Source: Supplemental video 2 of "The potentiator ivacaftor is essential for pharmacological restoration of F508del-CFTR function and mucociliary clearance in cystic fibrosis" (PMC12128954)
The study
The authors grow nasal epithelial cells from cystic fibrosis patients homozygous for F508del-CFTR at an air-liquid interface in PneumaCult medium. They compare vehicle, the correctors elexacaftor and tezacaftor (ET), and ET plus the potentiator ivacaftor (ETI), testing chloride channel function, mucus properties and mucus transport.

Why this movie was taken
It belongs to the photobleaching measurements of the mucus layer. The label in the frame reads ET. Cultures were treated for 3 days without washing so that mucus accumulated. Green is FITC-conjugated 2 MDa dextran added to the apical side to label the mucus. Cinnamaldehyde was given to stop coordinated ciliary movement and mucus transport. The confocal protocol is 5 frames before and 120 frames after a 30 s bleach of a preselected circular region, at 1.29 s per frame; the file has 125 frames. Single panel, no clock. Scale bar 100 µm.

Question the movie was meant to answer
How does the fluorescence in the bleached region of the mucus layer behave over time under this treatment?

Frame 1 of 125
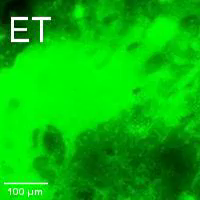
The surface of a cystic fibrosis nasal epithelium lies under mucus that has built up for three days. In such cultures, secretory cells release gel-forming mucins, CFTR-dependent chloride and bicarbonate secretion helps hydrate and unfold them, and cilia normally carry the gel away. F508del-CFTR misfolds and mostly fails to reach the apical membrane. Elexacaftor and tezacaftor help it fold and get there, but without ivacaftor its channel gating is not potentiated.

The FITC-dextran reports where the probe has entered the mucus, not the mucins themselves. At 2 MDa, its coils are tens of nanometres across, large enough for a concentrated mucin mesh to hinder them. After the bleach, any refilling should mainly reflect dextran diffusing through the gel, since cinnamaldehyde is there to remove ciliary transport.

This is the pre-bleach state: dextran fills a continuous mucus pool roughly 300 µm wide, with no bleached spot, although near-saturated signal could hide differences in concentration. The layer is heterogeneous. Oval, dextran-poor bodies tens of micrometres long sit in and beside the pool, possibly dense mucus clumps or cell debris that exclude the probe. The dimmer, speckled flanks are probably thinner mucus or epithelium rising into the focal plane. A single frame cannot show whether transport has stopped.

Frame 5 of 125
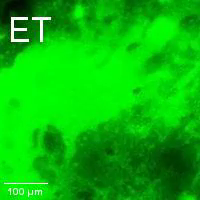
The mucus layer is standing still. Over about 5 s, the dextran-poor bodies, the edge of the pool and the speckles on the flanks keep their positions to within about a micrometre. In this study's own bead-tracking movies, moving mucus on vehicle and ET cultures travels only about 1 to 3 µm/s, slow for airway mucus, but even that would have displaced these landmarks by 5 to 15 µm.

This answers the question left open at the first frame: there is no net transport here on this timescale. That fits cinnamaldehyde having stopped coordinated ciliary movement, but many beads in those movies also stay put without obvious transport, so a locally stalled gel cannot be excluded. Individual cilia are not resolved, so some residual beating under the gel remains possible.

The dextran signal also holds steady on the dimmer flanks, where saturation cannot hide fading, so imaging alone is not bleaching the probe. No bleached spot is present yet, so these frames give a stationary baseline, and later refilling would be hard to attribute to bulk flow unless the landmarks begin to move.

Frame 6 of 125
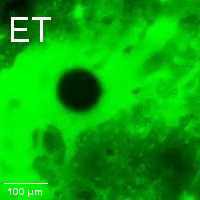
The bleach has switched off fluorescein on the dextran inside a disc about 100 µm across, almost to black. The dextran and mucins are probably still there, so this is an optical hole, not a gap in the gel.

The rim needs about 20 µm to climb from nearly dark to nearly full signal, so some dextran probably crossed it during the 30 s bleach; in the study's vehicle culture the same rim is only about half as wide. Free 2 MDa dextran in water should give roughly 27 to 34 µm. This points to moderate hindrance by the mucin mesh rather than trapping. The mucus near the disc dims, as expected if bleached dextran moved outward, but stray bleaching light could do the same, and the whole field is a few percent dimmer in this frame.

The pool border and large dextran-poor bodies hold position, but one small body at the pool's margin shifts by about 11 µm. Over roughly 30 s that is under 0.5 µm/s, so the stationary baseline needs qualifying: slow local creep persists. A faint extra shoulder already sits on one side of the rim. Refilling cannot yet be judged.

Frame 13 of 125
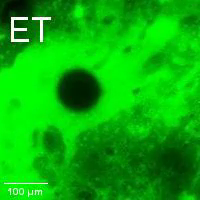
Unbleached dextran has begun to diffuse into the disc from all sides, but only just. Over about 9 s the inner rim brightens and blurs by a few micrometres while the centre stays almost black. The change is gradual and the hole keeps its round outline, as expected for diffusion through the gel; bulk flow would displace or shear it. The hole moves by about 1 µm and a small dextran-poor body nearby by about 2 µm, so creep contributes little.

The dark centre does not by itself show that dextran is trapped. Even in water, a 2 MDa coil would need roughly 100 s to cover the 50 µm radius. The rim is more informative: free dextran should have widened it to 30 µm or more by now, but it has gone only from about 20 to 22 µm, so the mucin mesh probably slows the probe. How much dextran is mobile, and how ET compares with vehicle or ETI, cannot be judged yet.

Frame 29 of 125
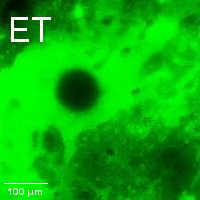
Dextran keeps diffusing inward from every side, and most of the exchange is still at the rim. Over about 21 s the rim softens steadily, from about 22 to 28 µm, while the half-dark outline barely shrinks. The centre lifts only slightly, by about 5% of its pre-bleach signal, perhaps from dextran that has crossed the disc or come from mucus above and below the bleached plane.

About 30 s after the bleach, free 2 MDa dextran would be expected to have restored something like 30% of the disc's average signal, although almost none at its centre. The disc has regained at most about 15%, which supports hindrance by the mucin mesh. The rim itself is not saturated, but the pre-bleach signal nearly was, so true recovery is if anything lower.

The hole creeps by about 2 µm and a small dextran-poor body beyond it by about 4 µm the same way, while an elongated body right beside the hole hardly moves. The gel is therefore not drifting as one piece; it probably shears slightly, perhaps between depths. No plateau has appeared, so the mobile fraction remains unknown.

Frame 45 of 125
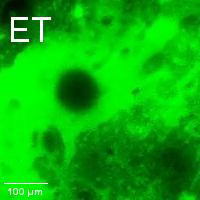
Fluorescent dextran is still diffusing into the bleached disc, slowly and without a plateau. About 50 s after the bleach, the dark floor has become a shallow bowl: the interior brightens gradually from rim to centre, and the half-dark outline has moved in by only a few micrometres at most. The mucus just outside is very slightly dimmer and more blurred, probably because bleached dextran is moving out in exchange.

Free 2 MDa dextran should by now have restored very roughly 35 to 40% of the disc's average signal and about 10% at its centre. The disc as a whole has regained at most about 21%, which favours hindrance by the mucin mesh. The central rise, about 10%, already matches free diffusion, so it is less informative: a fast-moving fraction or out-of-plane dextran could be adding to it.

The disc and a small dextran-poor body nearby creep another 2 to 3 µm, while the elongated body beside the hole and the large body near the pool edge barely move. The gel therefore yields locally, but the round hole shows no inflow. Slow and immobile dextran still cannot be separated.

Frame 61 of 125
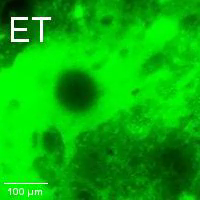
Dextran is still seeping into the bleached disc, and exchange remains slow and unfinished. About 70 s after the bleach, the interior is brighter than 21 s earlier and shades more gradually toward the rim, yet the disc is still about 94 µm across at half contrast and its centre remains darkest.

Free 2 MDa dextran should by now have restored very roughly 45% of the disc's average signal and 20 to 25% at its centre. The disc has regained at most about 27%, and its centre about 15%. The rim, now about 35 µm wide, is still distinct, which strengthens the case for hindrance by the mucin mesh. A faint shoulder on one side of the rim, present since the bleach, makes the softening look slightly uneven; it could reflect local mesh variation or a small dextran-poor patch.

The disc creeps another 2 µm and a small nearby dextran-poor body about 4 µm, while the large bodies hold, so drift cannot account for the interior brightening. No plateau has appeared.

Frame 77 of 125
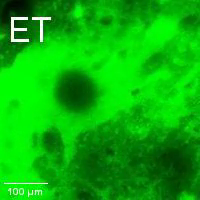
Dextran continues to refill the disc slowly, about 90 s after the bleach. The centre is brighter than 21 s ago and now stands about 20% recovered, but the disc is still about 94 µm across at half contrast and its rim remains distinct.

Free 2 MDa dextran should by now have restored very roughly half the disc's average signal and 30% at its centre, with little distinct rim left; the disc has regained at most about a third. A lifting floor inside a persistent rim is not what a single, uniformly slowed population would give. Perhaps some dextran moves readily while the rest is held in the mucin mesh, or probe enters from above and below. In alginate gel, too, 2 MDa dextran diffuses very unevenly from place to place (PMC6841743).

The disc and a small dextran-poor body nearby creep 2 to 3 µm the same way, while the faint shoulder stays put, so the disc is drawing away from it. That shoulder may be a separate dextran-poor body or bleached mucus lagging at another depth. No plateau is evident.

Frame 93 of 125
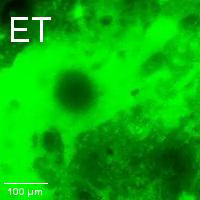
The dextran in the gel keeps exchanging, so slowly that this 20 s step is hard to see. About 112 s after the bleach, the rim is slightly softer and the centre has gained another 3 to 4% of its pre-bleach signal, a little less than in the step before, while the disc is still about 93 µm across with a nearly round outline.

By now, free 2 MDa dextran should have restored roughly 55% of the disc's average signal and 40% at its centre, over a broad, shallow gradient. This disc has regained at most about 36%, and its centre 23%. The surviving rim still favours hindrance by the mucin mesh. Refilling is slowing but has not levelled off, so there is no plateau from which to read a mobile fraction.

The disc and a small neighbouring body creep another 2 to 3 µm, but the faint shoulder stays put and is separating from the retreating rim. It is therefore more likely a separate dextran-poor body than uneven refilling, with mucus sliding past it slightly or moving at another depth; a barely visible dip lay there before the bleach.

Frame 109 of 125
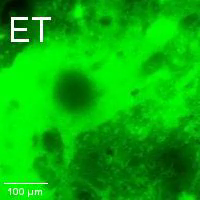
Dextran exchange continues at the same slow pace. About 133 s after the bleach, the disc's floor is brighter and flatter than 21 s earlier and its rim a little softer, but the hole is still about 93 µm across at half contrast. Free 2 MDa dextran should by now have restored very roughly 60% of the disc's average signal and 45% at its centre; the disc has regained at most about 40%, and its centre 28%. The dark interior therefore still favours hindrance by the mucin mesh. The continuing rise argues against a firm plateau, so slow dextran cannot be separated from a held fraction.

The disc and one small dextran-poor body creep another 2 to 3 µm the same way, while the elongated body beside the hole and the faint shoulder stay put. The mucus is still shearing slightly, probably between depths. This creep slightly distorts the hole's outline without filling it.

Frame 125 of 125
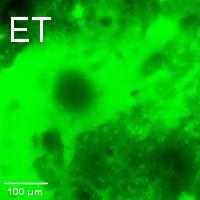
Dextran is still exchanging through the mucus when the recording ends, about 154 s after the bleach, and the disc is far from refilled. Over this last 21 s the rim softens a little more and the dark core narrows slightly, but its darkest part gains only about 2%. Free 2 MDa dextran should by now have restored roughly 60% of the disc's average signal and half at its centre; this disc, still about 91 µm across at half contrast, has regained at most about 43%, and its centre 30%. If the display is linear, that corresponds to diffusion slowed roughly two-fold, probably by the mucin mesh: real but moderate hindrance.

A small dextran-poor body creeps 2 to 3 µm more while the elongated one hardly moves, so slight shear continues without inflow. The faint shoulder loses contrast, leaving its identity uncertain.

Under ET, this mucus shows slow, incomplete recovery. In the study's matching recordings, the vehicle hole regains only about a tenth of its signal by this time and the ETI hole more than four fifths, so ET lies between them. With one culture each this is suggestive only, and without a clear plateau slow dextran cannot be separated from held dextran.

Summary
Three-day mucus lies on this F508del epithelium as a dextran-filled pool. Elexacaftor and tezacaftor help CFTR fold and reach the membrane, but without ivacaftor its gating is not potentiated. Chloride and bicarbonate secretion hydrates and unfolds mucins; how concentrated the gel remains should set how freely 2 MDa dextran moves.

Over the first 5 s the mucus shows no transport, consistent with ciliary coordination being blocked. The 30 s bleach then leaves a nearly black disc about 100 µm wide. By 9 s afterwards only the rim has softened; by about 50 s the interior is a shallow bowl. At 112 s the floor is clearly brighter, and at 154 s the disc persists, about 91 µm wide at half contrast. The gradual, all-round refilling points to diffusion, while the slow gel creep moves the hole without filling it.

The mesh probably slows the dextran, but moderately: the refilling fits diffusion very roughly half as fast as expected in water, if the display is linear.

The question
The bleached region recovers slowly, continuously and incompletely. Frame 13 shows a dark floor and narrow rim, frame 45 a bowl, frame 93 a brighter floor, and frame 125 a residual disc after about 154 s, with at most about 43% of the disc's average signal and 30% of its centre's restored.

These are upper limits, because the pre-bleach signal nearly saturates the display; the unsaturated flanks do not fade, so imaging itself bleaches little. Recovery slows without a clear plateau, so slow and held dextran cannot be separated. In the study's matching recordings, the vehicle disc regains only about 10% and keeps a sharp rim, while the ETI disc regains more than 80%, though that one is fully saturated beforehand and drifts more. ET lies between them, which fits correctors alone loosening the mucus partly; single cultures cannot establish it, so replicates are needed.

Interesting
1. The mucus shears as it creeps. From frame 13 to 125 the disc moves roughly 12 µm and a small dextran-poor body roughly 20 µm, while an elongated body beside the hole and large bodies at the pool edge hold. The motion is clear; residual beating, drainage or relaxation could drive it. Tracking beads at several depths, with high-speed ciliary imaging, would test this.

2. The disc's floor brightens while its rim persists, more than one uniformly slowed population would predict. Mixed dextran mobility or entry from other depths could explain this. Reversible fluorescein photobleaching is probably a small part, since the vehicle centre rises only about 7%. Z-stack FRAP, different spot sizes and a fixed-gel control would separate them.

3. Large dextran-poor bodies stay dark throughout, so their contents do not visibly take up probe. They could be dense mucus, shed cells or gas bubbles; confidence in their identity is low. MUC5AC/MUC5B and nuclear staining, smaller dextrans and transmitted light would distinguish them.

